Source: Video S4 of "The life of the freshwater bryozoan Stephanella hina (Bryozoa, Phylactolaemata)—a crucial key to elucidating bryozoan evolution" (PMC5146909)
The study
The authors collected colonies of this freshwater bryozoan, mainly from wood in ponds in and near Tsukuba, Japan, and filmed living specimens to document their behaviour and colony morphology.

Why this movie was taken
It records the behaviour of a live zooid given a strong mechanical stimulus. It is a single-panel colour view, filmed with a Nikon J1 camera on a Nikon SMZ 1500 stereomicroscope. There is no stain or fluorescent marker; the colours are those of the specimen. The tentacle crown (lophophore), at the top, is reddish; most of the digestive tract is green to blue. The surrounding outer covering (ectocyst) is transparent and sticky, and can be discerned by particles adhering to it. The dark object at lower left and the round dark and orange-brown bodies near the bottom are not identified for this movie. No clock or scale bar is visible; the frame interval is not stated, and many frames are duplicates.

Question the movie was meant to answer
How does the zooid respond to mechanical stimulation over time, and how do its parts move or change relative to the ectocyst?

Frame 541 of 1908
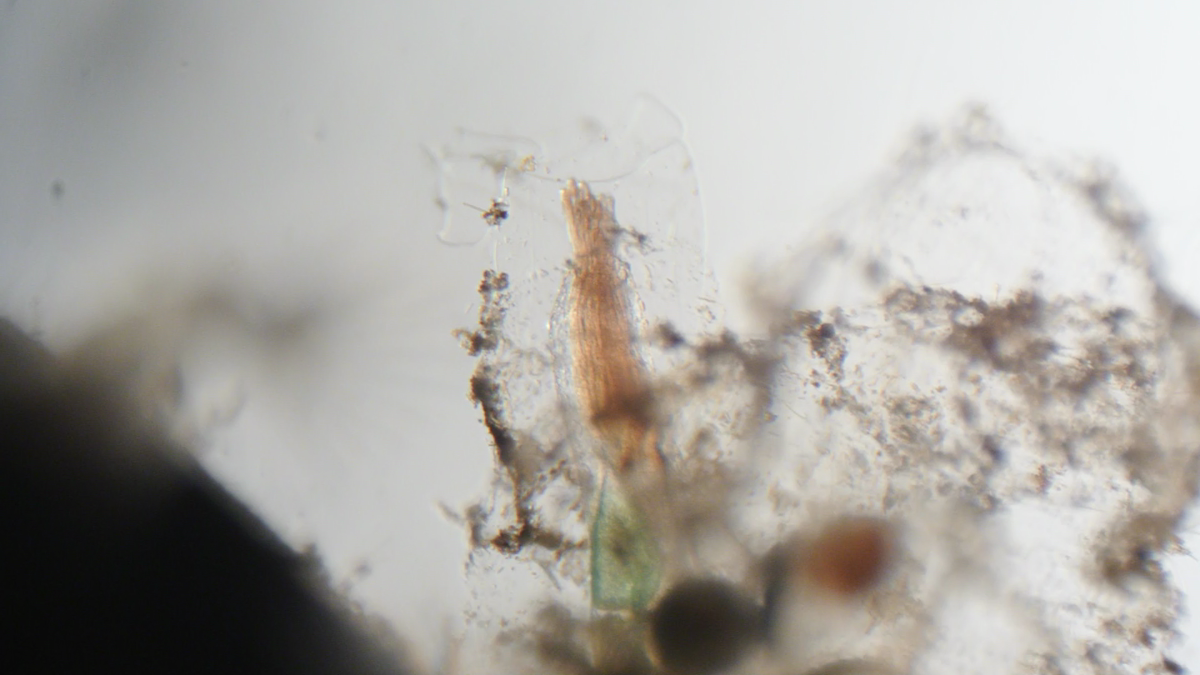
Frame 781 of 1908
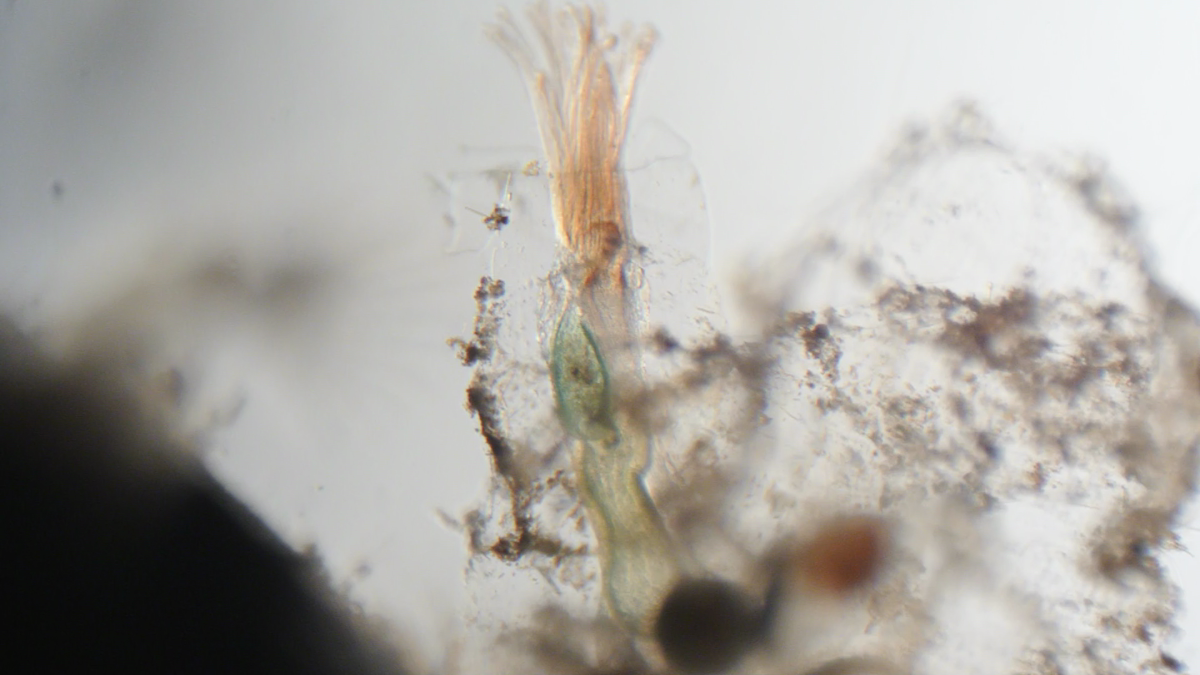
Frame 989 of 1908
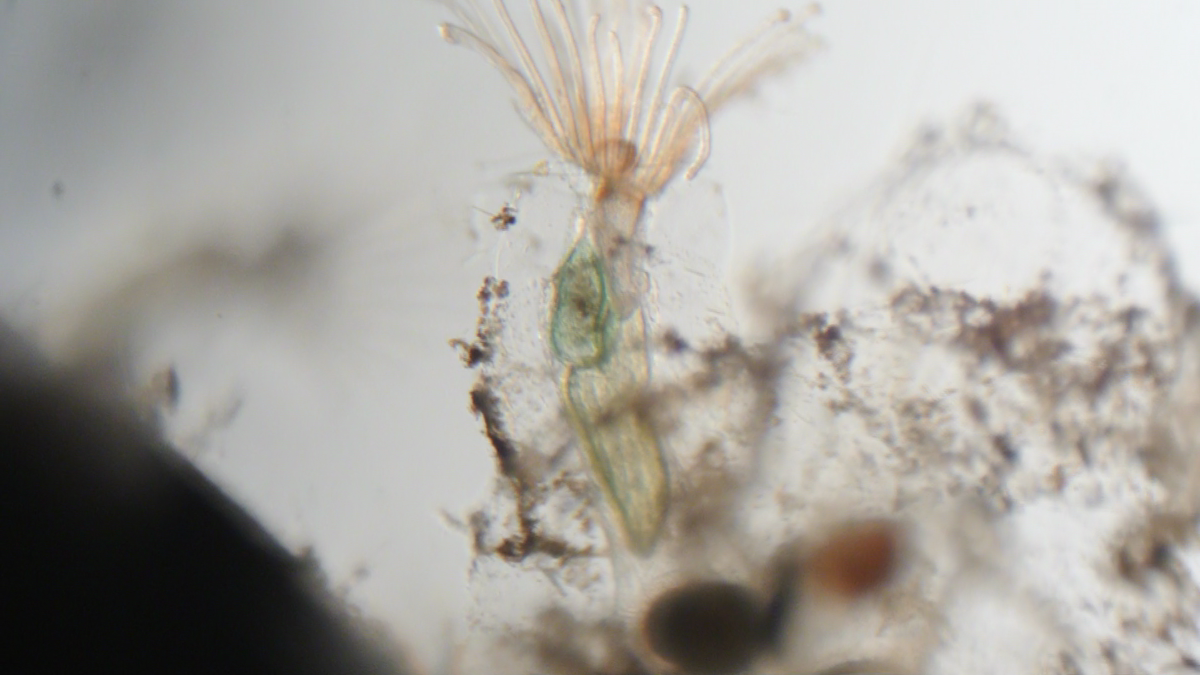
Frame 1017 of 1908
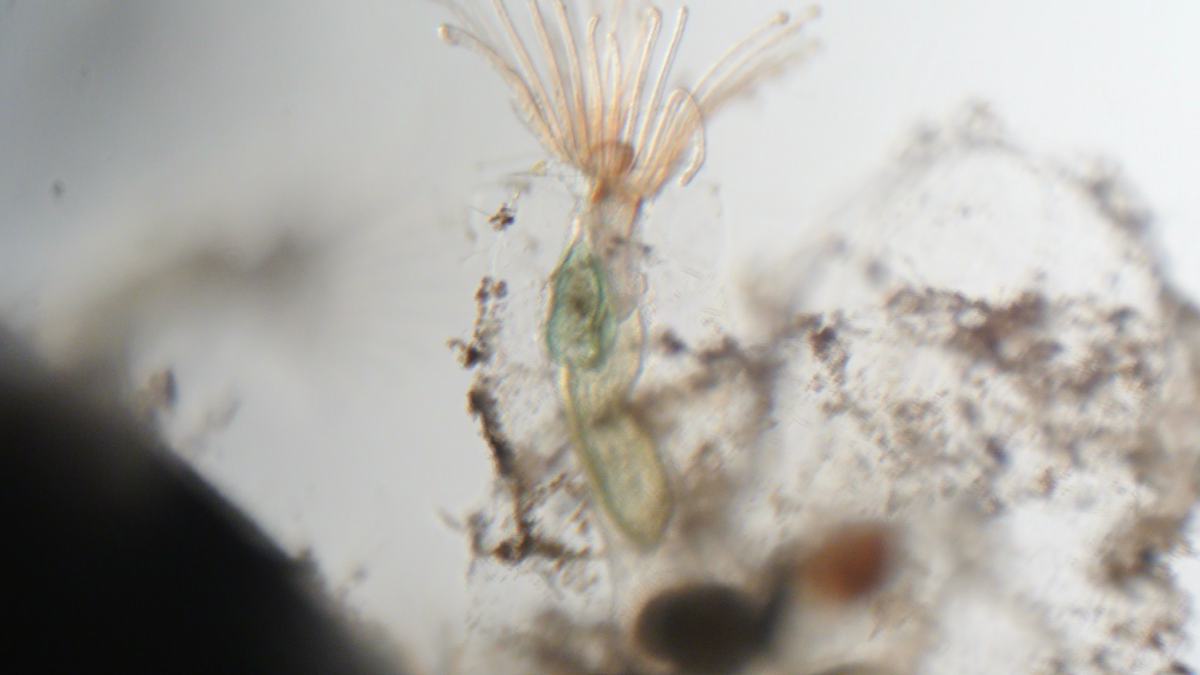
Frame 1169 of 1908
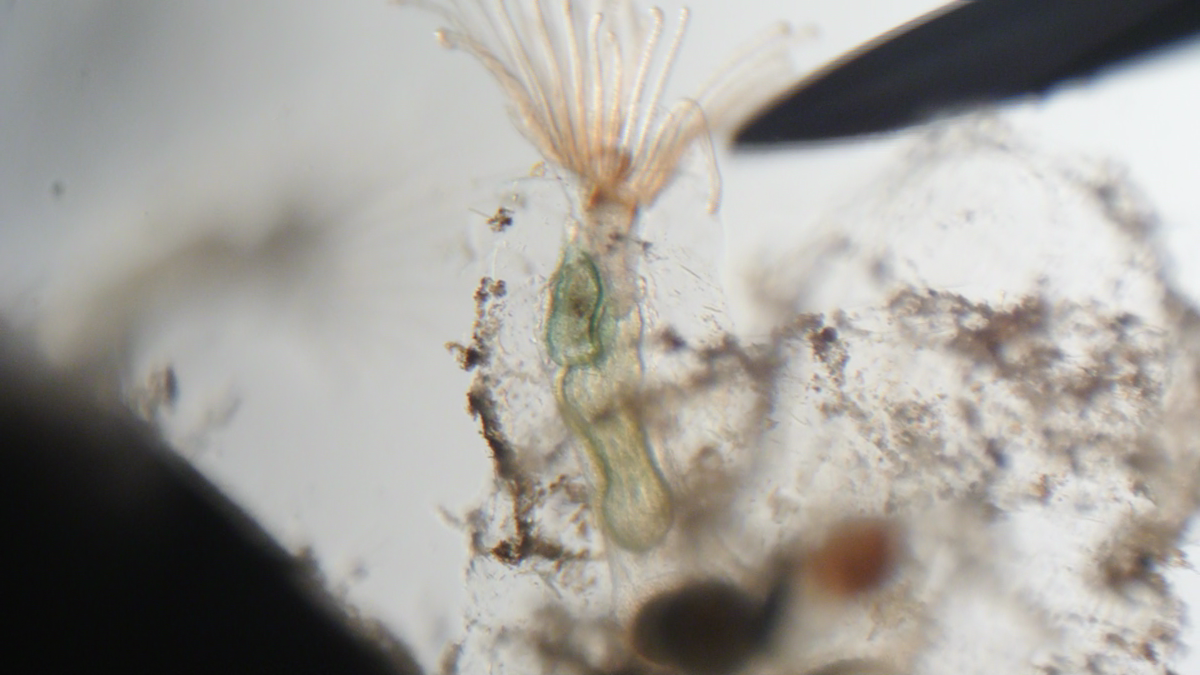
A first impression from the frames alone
Re-extension follows a repeatable fast-slow-fast course, slowing before the crown opens. Seen: in the first recovery the tips climb quickly from about 327 to 436, slow through about 490-599, then speed up from about 653 to 762. In the second they climb quickly around 1415-1469, slow through about 1524-1633, then speed up from about 1687 to 1796. Both slow phases occur with the still-closed tips just below or at the upper ectocyst threads. The earlier notes treated the first slowing as temporary and did not compare the two. Inference: repetition at the same place suggests either a mechanical step, such as the tips passing a narrow orifice or the sheath beginning to evert, or a sensory hesitation before exposing the crown.

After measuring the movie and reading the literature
Zooid re-emerges fast, slow, then fast
In both of the two recoveries filmed, one poked freshwater bryozoan came back out fast, then slowly, then fast again, and its body wall came to rest just as its tentacles sped up, though what causes the slow stretch was not tested.

The tests that would settle the cause are missing: many zooids in focus, rim and crown tracked separately from the start, and a trimmed tube or relaxed aperture. What follows rests on one zooid and two recoveries.

When poked, this zooid pulls its tentacle crown deep into a loose transparent tube, then climbs back out. The first reader noticed that both climbs go fast, slow, fast. That holds in 2 of 2. After registering frames on particles stuck to the tube, the tips rise at 0.86, 0.30, then 1.04 px/frame, and at 0.83, 0.22, then 0.94. The slow-down is three- to four-fold, smooth, and never a stop. It falls at a similar place both times, at or just under a fine arc of the tube's upper edge. Camera moves and a brightness step lie outside the slow stretches.

The reasons first offered are only partly supported. In the first recovery the tips cross the arc already accelerating, so it does not look like a barrier; in the second they cross close to their slowest frames, so there it is not excluded. The tips already stick out of the animal's own opening before the slowest frames, so this is not tips first passing the orifice, though resistance to the wider bundle remains possible.

What the movie adds is the body wall. Beside the bundle, clear streaks of wall texture slow and come to rest near frames 610-625 and 1615-1637, just as the tips speed up. The epistome and green stomach then travel upward inside the wall. I read this as two movements added together: the trunk lengthening and finishing, then the crown sliding out.

Some measurements do not fit neatly. Two of six wall tracks failed. The early difference between tip and wall speed is slightly negative in the first recovery and dips before rising in the second. A second method showed renewed movement on the right side, probably the crown entering the strip. No wall track covers the first fast phase.

Elsewhere, 1 of 4 zooids plotted in S1 shows a similar tip slowing, blurred; none resolves the wall. Movies of stripped zooids cannot decide.

The source paper gives the mechanism, a mid-stage picture (Fig. 7) and both cycles, but I found no time course in the passages read. Anatomy papers supply candidate muscles and sensory cells. This is a kinematic detail of a known protrusion mechanism; its cause is open.

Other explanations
1. Barrier at the ectocyst arc or lip: about 12%. For: slowest stretch at or just under the arc in 2 of 2; in recovery 2 the tips cross the arc at about 1590-1610, close to their slowest frames. Against: in recovery 1 (1 of 2) they cross at about 545-560 already accelerating, with the arc flat; the tube is wide (Fig. 7); S1 zooid P slows beyond its ectocyst particles (blurred).
2. Zooid orifice or sphincter resisting the wider bundle: about 35%, compatible with the two-step account. For: bundle waisted at the rim. Against only the simplest form: tips are already outside the rim before the slowest frames.
3. Sensory hesitation before exposure: about 20%, may coexist with 2. Nothing here tests it.
4. Drift, zoom, focus or splice: <3%.
5. Foreshortening from tilt or bending: about 7%. A wall plateau during tip acceleration is not expected from one change of angle, but depth was not measured.
The percentages overlap and need not add to 100.

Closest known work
Nearest opened paper: PMC5146909 (the source): same animal and cycles, general mechanism and a mid-stage picture. Left as new: the measured fast-slow-fast tip course and the body-wall arrest that accompanies it, in one zooid.
PMC7654017 (passages opened): S. hina body-wall grid, vestibular wall with diaphragmatic sphincter, dilatators, duplicature bands and possible sensory orifice cells; anatomy, no motion in the passages read.
PMC5688826 (passages opened): apertural muscles of other phylactolaemates; duplicature bands said to prevent complete eversion.
PMC9580149 (passages opened): protrusion by raised coelomic pressure; no time course found.
PMC5992719: seen in search only.
Six searches found no phylactolaemate protrusion kinematics; older and paywalled work is outside them.

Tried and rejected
Green stomach-top segmentation: jumps between objects. Structure-tensor wall speed: biased by static particles, about 20% low on a synthetic shift, and contaminated on the right by the crown. Two of six ridge tracks locked on or drifted to other features. Apparent slight wall retreat after about 700 and 1720: static ectocyst lines drift too. S1 zooids R and T and movie S7 rejected as measurements. Tip position after about 780 and 1785 unusable.

